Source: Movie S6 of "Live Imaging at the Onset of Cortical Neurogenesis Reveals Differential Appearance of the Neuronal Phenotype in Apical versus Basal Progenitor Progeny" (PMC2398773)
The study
The authors made mice in which dividing neuron-producing progenitors and newborn neurons both carry GFP, in different parts of the cell, and filmed brain slices to follow progenitor divisions and the behaviour of the cells produced.

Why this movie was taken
It belongs to a supplementary part on early polarization of young neurons. It shows an acute 500 µm slice culture of dorsal telencephalon from an E11.5 Tis21-nucGFP/Tubb3-mGFP double transgenic mouse embryo, with no drug treatment mentioned. All GFP is shown in white: nuclear signal marks neurogenic progenitors and can be inherited by their daughters; plasma membrane and Golgi signal marks neurons. Two-photon maximum projection of the planes (2.7 µm steps) showing the cells of interest, one stack every 10 min. In the matching figure the ventricular (apical) surface is down and the pial surface up. No clock or scale bar is visible in the two frames seen; the total time covered is not stated. The caption does not explain the yellow arrowhead.

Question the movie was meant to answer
How do the processes and cell bodies of young neurons behave over time in the slice?

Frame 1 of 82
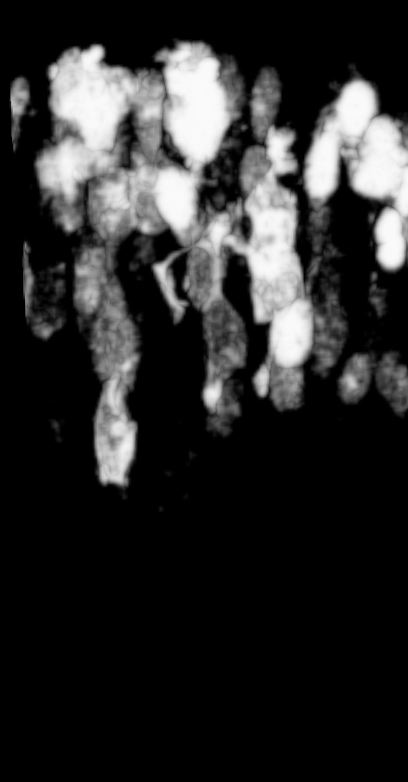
This slice is early cortical wall just as it starts making neurons. Neuroepithelial and radial progenitors span the wall, moving their nuclei toward the ventricle to divide, and those committed to neurogenesis switch on Tis21, which loads GFP into their nuclei. Newborn neurons switch on Tubb3, which puts GFP in the plasma membrane and Golgi, and they must leave the ventricular side, settle beneath the pia and build polarity. The movie asks how their processes and cell bodies behave meanwhile.

At the start, the wall already holds cells at several stages. The brightest cells crowd the pial side and are probably neurons of the forming preplate, though saturation hides where their GFP sits. Deeper, dimmer oval nuclei aligned radially fit Tis21-GFP in progenitors, or in daughters that inherited it. Between them, a membrane-labelled process branches around one such nucleus, one arm bending back toward the ventricle, so at least one young neuron is already extending processes; its parent soma is unclear in this projection. The most apical labelled cell is elongated with a bright outline, perhaps a young neuron still on its way outward. The tissue nearer the ventricle shows almost no GFP, which may mean unlabelled progenitors or simply the planes chosen.

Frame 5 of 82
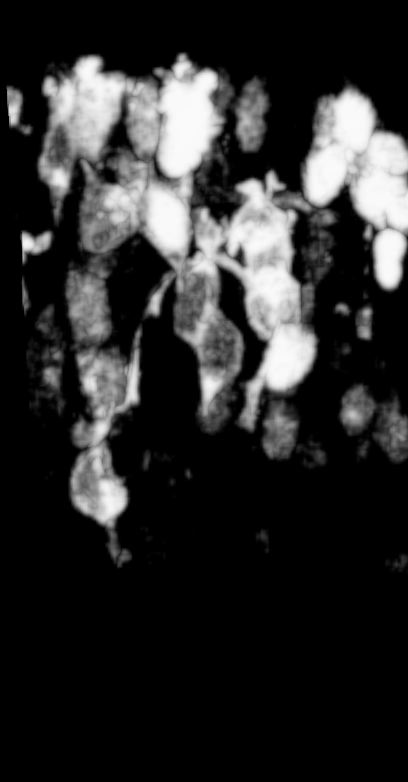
Young neurons are exploring with highly dynamic processes, while most cell bodies hold roughly their places relative to their neighbours. Over about 40 minutes, the arm that bent toward the ventricle first curls back on itself, then forks. One branch shortens or disappears as the other reaches apically alongside neighbouring cells. This is probably local actin-driven protrusion and retraction, with microtubules perhaps stabilizing the surviving branch. The bright soma just pial to it now tapers into its base, making that soma a plausible parent, though overlap in the projection could mislead.

Other neurons behave similarly. A bright, deeper cell extends an apical process with a broad tip, shortens it, then lengthens it again, while another sends blunt protrusions toward the pia. The most apical labelled cell rounds up and grows a thin ventricle-directed process; its soma has shifted slightly apically, so my suggestion that it is migrating outward has no support yet. Protrusion at both ends suggests that the final axis is not yet fixed.

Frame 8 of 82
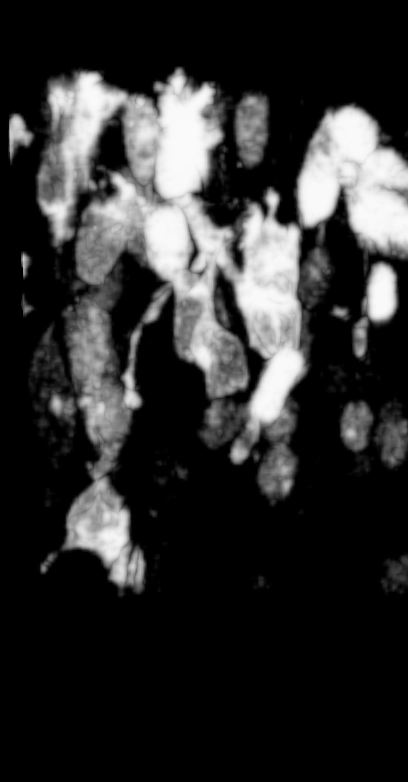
Young neurons are rapidly remodelling their protrusions, and most somata still keep their relative places. The clearest case is the most apical labelled cell. Over 30 minutes, its single thin apical process gives way to short protrusions on several sides, then to two thick, splayed feet. One foot then thins and the other ends in fine strands, though a tip moving during the stack could create such parallel lines. Its pial-side neck persists, so the cell is multipolar on its apical side without losing its radial axis, probably through competing actin-rich protrusions.

Elsewhere, the long apical arm briefly forks at its tip, then shortens to a small bulb. The soma I suggested as its parent has rounded up at its base, weakening that link. A neighbouring cell withdraws its apical taper, and the bright deeper cell stretches into a slender rod with a bulb-tipped process. Nearer the pia, neighbouring protrusions form a bridge that is gone ten minutes later, so that apparent contact, if real, was transient.

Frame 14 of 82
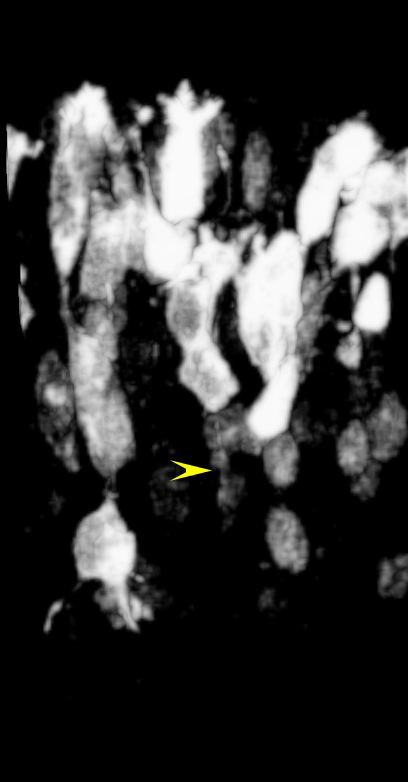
Young neurons keep replacing their processes instead of building on any one. The long apical arm thickens near its tip, then collapses within about 20 minutes to a stub at its base, so reaching far toward the ventricle did not commit it to persist. The most apical labelled cell first withdraws both feet and rounds up, then sends out a long, oblique apical process and a second foot. The long process soon shortens while the other foot splays. Its pial-side neck survives, so the radial axis outlasts each apical protrusion, probably because only the neck is stably anchored.

The two pial-side neighbours touch again and stay bridged for about 40 minutes before a cleft opens, longer than the brief contact I noted earlier.

Deeper, one dim oval nucleus moves steadily apically past its neighbours, as expected of a Tis21-GFP progenitor heading to divide. At the arrowhead, a faint cell now extends toward the ventricle, possibly a new neuronal process.

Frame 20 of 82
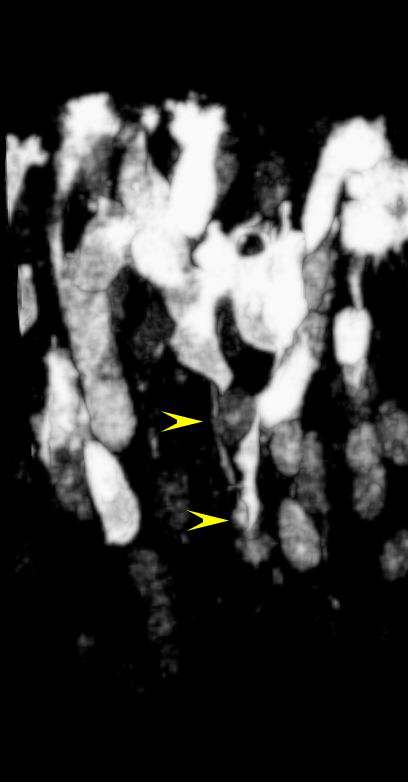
The most apical labelled neuron has switched from probing toward the ventricle to moving outward. Its pial neck first thickens and splits into several strands, while its apical feet shrink. Within the last 20 minutes or so, the feet are withdrawn and the soma becomes a smooth spindle that shifts pialward beside its neighbour. This supports my early idea of outward migration, and the remodelled neck argues against my later view that it was stably anchored. Actomyosin contraction and microtubule-based pulling on the nucleus probably drive the shift.

The arrowheads follow a thin ventricle-directed process, now traceable to the tapered base of a neuron, so the faint shape I called a cell probably included this process. It lengthens for about 20–30 minutes, after which its far end becomes hard to follow. The bright deeper neuron meanwhile extends its own apical process, which forks and then thickens alongside it. The two may touch, but projection overlap leaves contact, and ownership of the distal segment, uncertain.

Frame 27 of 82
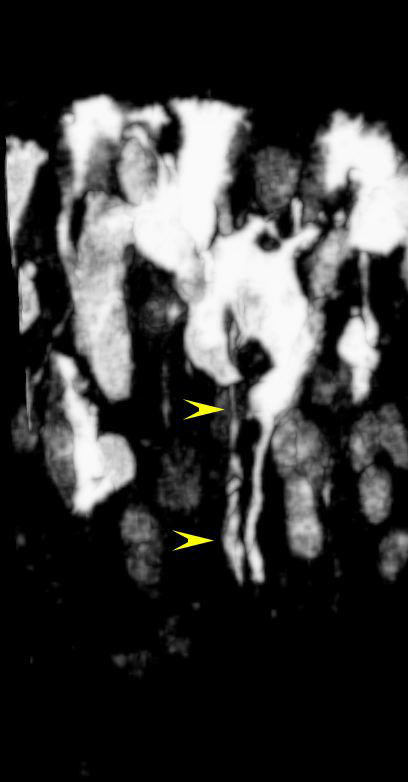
Two neighbouring neurons now each sustain a long process toward the ventricle, so the constant turnover I described earlier is no longer the whole story. The bright deeper neuron's process extends quickly for about 20 minutes, becomes thin and even in calibre, then holds near that length while its tip briefly fans into fine branches, like a small growth cone. The arrowhead process stays attached to the other soma's tapered base and, by the last frames, can be traced to a similar depth. Microtubules probably now support both shafts while actin drives the tips. Their tips meet or overlap for a while, then lie apart at the end, so any contact so far was temporary.

The most apical labelled neuron carries its outward move further. Its soma climbs for about another 30 minutes, which completes a shift of roughly one soma length toward the pia within about an hour, and then holds its new place among its neighbours. Meanwhile its pial end splays, a round body that is probably its own soma bulges beside a bright shaft, and ragged feet grow back on the apical side without drawing the soma back. A quick step followed by a pause fits stop-and-go migration, though one step cannot show a rhythm.

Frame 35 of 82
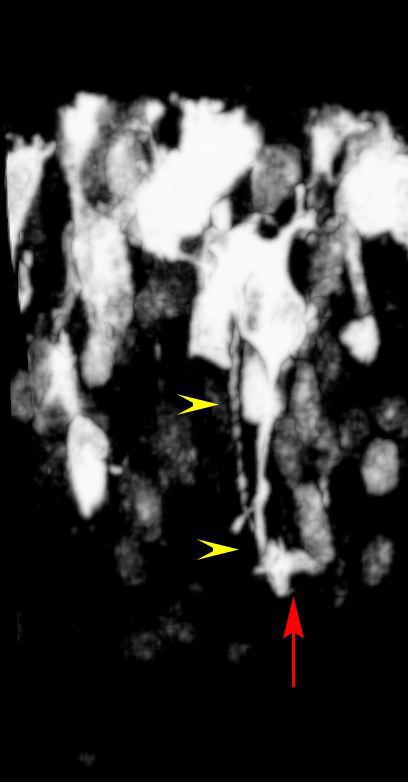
At least one of the paired processes now ends in a large growth cone. The tips converge again within about 20 minutes and stay together or overlapping for the rest of the interval, longer than before, so some adhesion between them is possible. Within the last 20–30 minutes, their shared end broadens into a splayed, sideways-reaching fan (arrow), then becomes more compact. Actin-rich exploration probably drives this while microtubules support the shafts, which would fit early axon formation. The brighter shaft reaches the fan in the last frame, but the crossing tips leave ownership uncertain. Side branches remain short-lived: one disappears within about ten minutes. The arrowhead shaft looks beaded, perhaps with transported membrane.

The bright deeper neuron's apical taper becomes a rounded swelling that persists at the process base, perhaps its soma moving in or an overlapping cell. The most apical labelled neuron loses its ragged feet, and the round body merges into a smooth spindle on a thin pial neck, which supports my reading of that body as its soma. The spindle keeps the more pial place it reached earlier, so the outward step has not been undone.

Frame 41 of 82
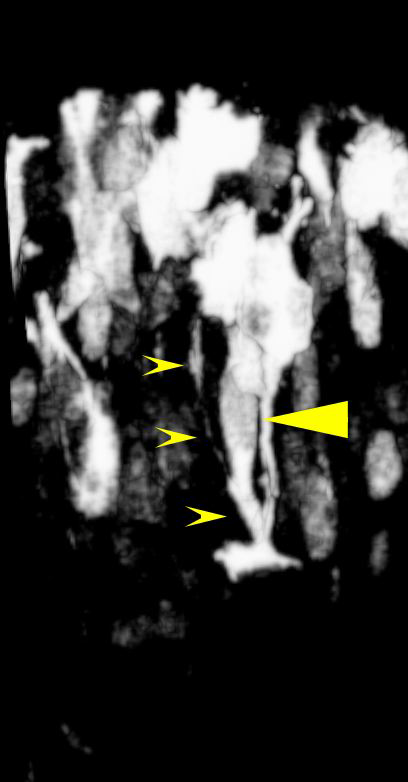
A neuronal cell body now appears to be moving toward the ventricle, so these processes can apparently serve as tracks for the soma as well as probes. The paired shafts first sprout fine side strands and frayed sheets, lost within about 10–20 minutes. In the last 20 minutes, the shaft that lay on the course of the beaded arrowhead process abruptly widens, and a smooth, elongated, dimmer body (large arrowhead) slides past the rounded swelling and fills its upper half. The swelling stays behind on the neighbour's shaft, so the two are probably different cell bodies. A shift in depth could mimic the movement, but the body's steady progress favours a soma. Microtubule motors and actomyosin probably carry the nucleus into the dilated process. A thin strand (arrowheads) now runs along the body's outer side from the pial direction and joins the shaft below it, probably a second, pial-directed process of the same cell.

Meanwhile the shared tip flattens into a broad foot at nearly constant depth, with dim labelled tissue still apical to it. It has probably stopped advancing and gripped its surroundings, perhaps anchoring the pull, but ownership remains unclear.

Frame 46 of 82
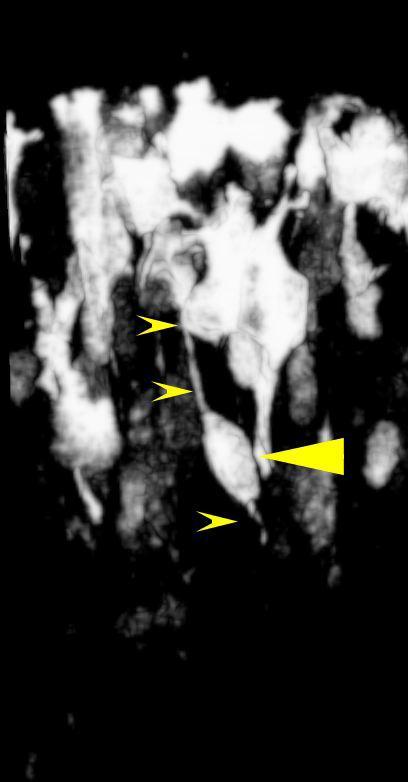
A neuron is translocating its cell body toward the ventricle inside its own process, leaving a thin trailing process toward the pia. The dim, smooth body separates from the swelling above it and advances for about 20 minutes, its rear tapering to a point, then holds its depth for about 30 minutes as it rounds and becomes a spindle. The separation supports a moving soma rather than a bulge of the neighbour. The arrowhead process, joined low on the shaft at first, comes to meet the body's pial shoulder and aligns with its axis, while the pointed rear beside it is drawn in, so this side process becomes the cell's remaining pial link. Motors acting on the nucleus and actomyosin squeezing the rear probably drive such a brief jump.

The broad foot shrinks at nearly constant depth during the advance, compatible with anchoring the pull. The two tips then part: the neighbour's shaft retracts well toward its soma, and the translocating cell's leading process withers to a strand. Lost anchorage might explain the stall. The most apical labelled neuron also rounds its soma and sends out a new apical process.

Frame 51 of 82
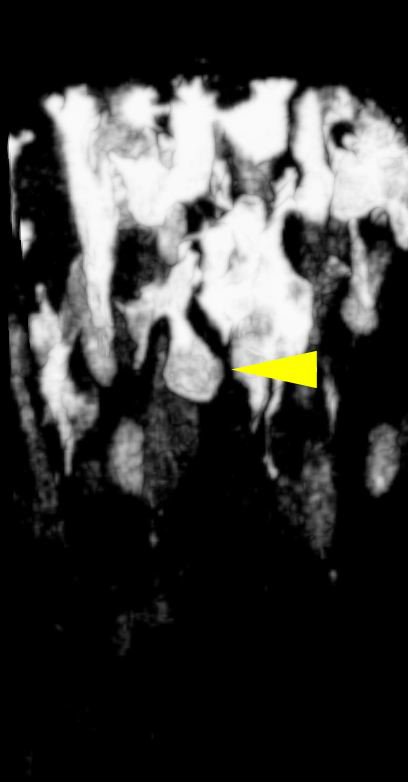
The neuron reverses its cell body's course and moves back toward the pia, so the stall I noted became a turnaround. Its withered ventricle-directed strand is gone within 10 minutes. The soma then retreats for about 40 minutes, with faster steps at the start and near the end, while its thin pial process shortens and thickens into a broad neck. Calling that process simply "trailing" was too narrow, since it now leads the return. Loss of apical grip probably lets actomyosin tension in the still-attached pial process pull the soma back, perhaps with motors repositioning the nucleus.

Polarity of protrusion flips too. The apical pole ends smooth and round, while the neck sprouts fine strands, then an apparent side arm that hooks toward the ventricle, although overlap leaves its ownership open. The neighbour keeps its soma in place and its two thin apical processes short, so this retreat is not shared by the tissue. The most apical labelled neuron looks abruptly slimmer in the last frame, which a depth change could explain.

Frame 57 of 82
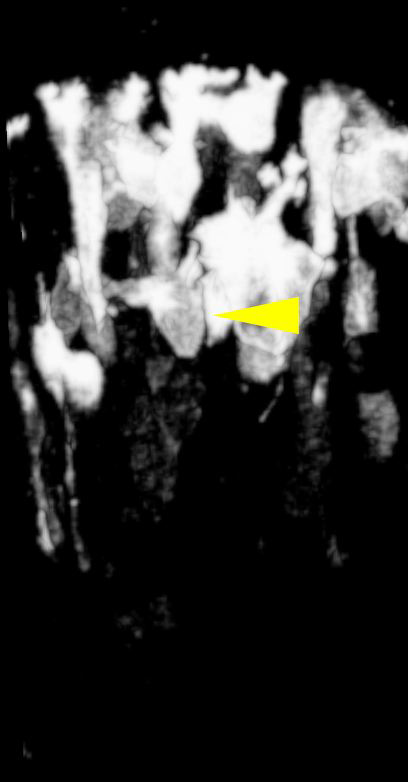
The returning neuron swaps a simple radial shape for a sideways-branched one. Its soma keeps creeping pialward for about 40 minutes, then nearly stops, while its pial neck shrinks to a short, curled stub. Meanwhile the side arm straightens into a broad, lateral process continuous with the cell, which makes my doubt about its ownership less likely. The arm's ventricle-directed branch thins into a long strand and vanishes within about 30 minutes, but the lateral arm persists. Actomyosin tension probably finishes the retraction as adhesion and microtubules stabilize that arm; whether it becomes an axon cannot be told here.

The bright deeper neuron loses most of its thin apical processes while a dimmer, rounded body bulges from its apical side. That could be its own soma shifting, or an overlapping cell. On the other side of the returning neuron, a bright neuron regains its full outline, rounds up sideways and sends a thin, beaded process far toward the ventricle within about 50 minutes. It is probably the same most apical labelled neuron, now with its soma slightly nearer the pia, so a neuron that is moving outward can still grow an apical process.

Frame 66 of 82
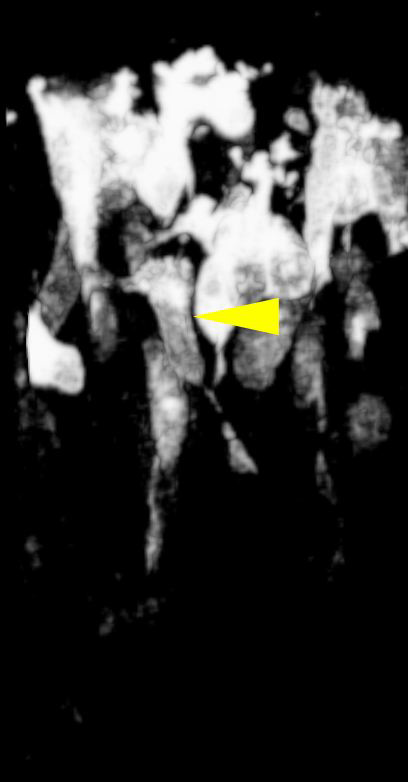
The returning neuron restores a ventricle-directed axis. Its smooth apical pole tapers within 20 minutes, splits into short feet over the next 20, and by another 20 sends out a thin, oblique process ending in a growth-cone-like tip. The process reaches further while the soma elongates and edges apically behind it. Actin probably drives the exploring tip and microtubules the slender shaft. The lateral arm meanwhile thins and shortens but is not lost.

A dimmer body emerges from beside this soma and brightens into a spindle, whose free end then slides toward the ventricle by about half its length in 30 minutes. Its even, mottled filling with no bright rim fits a Tis21-GFP nucleus moving apically better than a neuron's membrane label, and the abrupt brightening may be entry into the projected planes. A second, straight apical process appears in line with it. When first seen, this process can be followed along the spindle's edge to the returning neuron's apical pole, so it may belong to that neuron, though overlap leaves this open.

Other neurons still turn processes over. The bright deeper neuron grows a short apical taper late on, and pial-most neurons fan out fine protrusions, then shorten them. Beside the sideways-rounded neuron, a bulb-tipped process advances for about 20–30 minutes and then disappears, probably by retraction, though that neuron also drifts toward the field's edge.

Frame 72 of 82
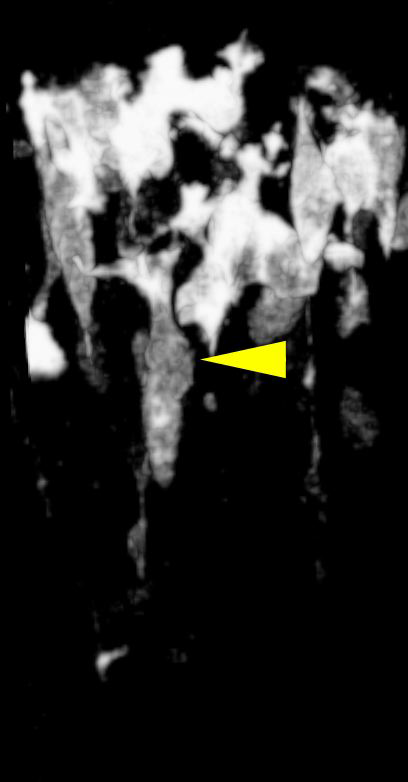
The returning neuron makes a second trip toward the ventricle, again with its soma following an apical process. The process thins and reaches further for about 20 minutes while the soma moves apically, leaving a narrowing neck below the branch point of the lateral arm. Within about 30 minutes the soma nearly stops beside the dim spindle. The process then loses its visible link to the soma, breaks into fragments and is almost gone by the last frame, perhaps through retraction or departure from the projected planes. Nuclear motors and actomyosin probably move the soma, and losing the leading process may again remove traction. The lateral arm survives and reaches sideways again; it may help anchor the pial end.

The spindle overlaps the arriving soma, so their border is unclear, but its free end creeps further toward the ventricle, as an apically migrating progenitor nucleus would. The straight process beside it thins while its bulbous tip stays near the same depth; it now runs along the spindle's flank rather than from its point, which favours a separate owner. The bright neuron alongside keeps switching between blunt, splayed and tapered apical ends without its soma following. A small, bright labelled piece also appears far apically, without a visible soma.

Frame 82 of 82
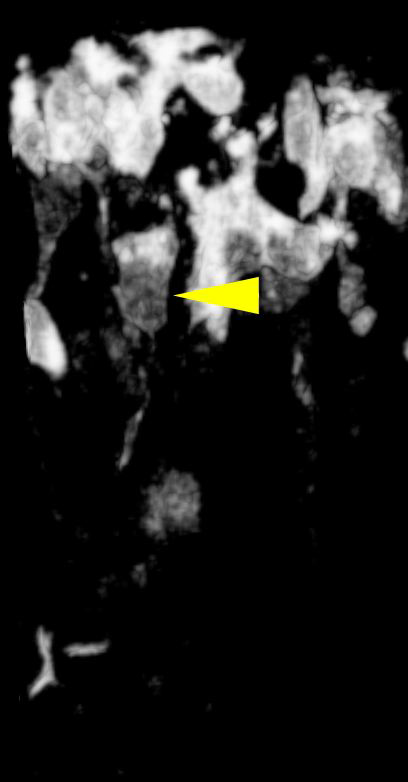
The returning neuron reverses again: its second trip toward the ventricle, like the first, ends in retreat. Its soma separates from the spindle and moves pialward for about 40 minutes, then stays almost still relative to the tissue, filling its neck until the cell is short and broad. The lateral arm flickers, shrinks to a stub and is absorbed, so my suggestion that it anchored the pial end now looks weak. The bulb-tipped apical process retracts over about 30 minutes and now lines up with this neuron's apical tip, so it probably belongs to it; late on it reaches out again as a thin strand. Actomyosin contraction and lost apical grip could again drive the return.

Nearby, a progenitor probably enters mitosis. The spindle gives way within 10 minutes to a larger, dimmer body further apically, which becomes an evenly filled sphere for about 20 minutes. That is what a Tis21-GFP nucleus would do if it moved apically, lost its envelope and let GFP fill a rounding cell. The sphere then widens parallel to the surface, and one frame before the end it is pinched into two unequal lobes, probably late division with a cleavage plane along the radial axis. In the last frame the lobes merge into one irregular body, perhaps overlapping, so two separate daughters are not seen. A different cell entering the planes could explain the jump in position, but not the pinching.

A neighbouring elongated neuron also draws its soma pialward. Across the movie, processes and somata of the returning neuron move reversibly, without it visibly settling on a lasting axis.

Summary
Early in cortical neurogenesis, progenitors committed to making neurons carry Tis21-GFP in their nuclei, and their neuronal progeny carry Tubb3-GFP in plasma membrane and Golgi. At one stack per 10 minutes, the movie spans about 13.5 h. For the first 3 h, young neurons repeatedly extend, fork and withdraw processes while most somata roughly keep their places; one dim nucleus, probably a progenitor's, moves apically. At about 3–4 h the most apical labelled neuron shifts its soma outward by roughly one soma length, and it does not go back. From about 3.5 h, two neighbours sustain long ventricle-directed processes, whose tips converge and form a broad foot by 5.5–7 h. At about 6.5–7 h, one neuron's soma advances into its apical process, trailing a thin pial process, and holds until about 7.5 h. It retreats mostly by 8.5 h, when a lateral arm appears. It sends out another apical process and advances again between about 10.5 and 11.5 h, then retreats by 12.5 h and ends short and broad. In the last hour, a probable Tis21-GFP progenitor rounds up and pinches in two. Actin protrusion, microtubule support and actomyosin pulling probably drive the neuronal changes, but none was imaged.

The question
Young neurons explore with processes that grow, branch and retract within tens of minutes, and their somata can follow such a process and return. The movie answers the question partly. Process turnover is clear and seen in several neurons (frames 1–35). Reversible soma movement is best shown in the neuron at the large arrowhead: apical advance in frames 40–43, return in 46–55, a second advance in 63–69 and a second return in 72–76. These moves remain after allowing for the slow drift of the whole slice, but they are essentially one well-followed cell. Not every soma oscillates: the most apical labelled neuron moves pialward in frames 18–23 and stays displaced, although its identity is less certain after a brief dimming at frames 51–52. Overlap in the projection leaves some process ownership uncertain, cells may leave the planes, and neither final polarity nor axon identity can be judged.

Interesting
The neuron's apical process or its grip fails around the time each advance stops, before the soma turns back (frames 43–47 and 69–73). Apical traction may oppose pial tension. I am moderately confident in the timing but not the cause, because fading could reflect depth. Cutting the apical or pial process by laser, or inhibiting myosin II, would test this.

Two neighbouring processes converge on a broad foot (frames 33–43), then part before the retreat. They may share an adhesive site or guide each other. My confidence is low because their tips overlap. Sparse multicolour labelling with finer optical sections, then blocking candidate adhesion molecules, would help.

A spindle beside the returning neuron slides apically (frames 63–75), then a larger, dimmer sphere forms further apically and pinches into two lobes (frames 76–81). This looks like a neurogenic progenitor entering and nearly completing division. I am fairly confident of a division, less so that the spindle was the same cell, and no separate daughters are seen. Filming longer with a chromatin marker would settle it and show whether the daughters become neurons.

From about 11.7 h, labelled pieces lie far apical to the main neuronal group, ending as a forked structure and a short rod without a visible soma (frames 71–82). They could be process tips of neurons outside the planes, or detached fragments. My confidence is low. Deeper stacks and staining for axonal and dendritic markers could trace and identify them.

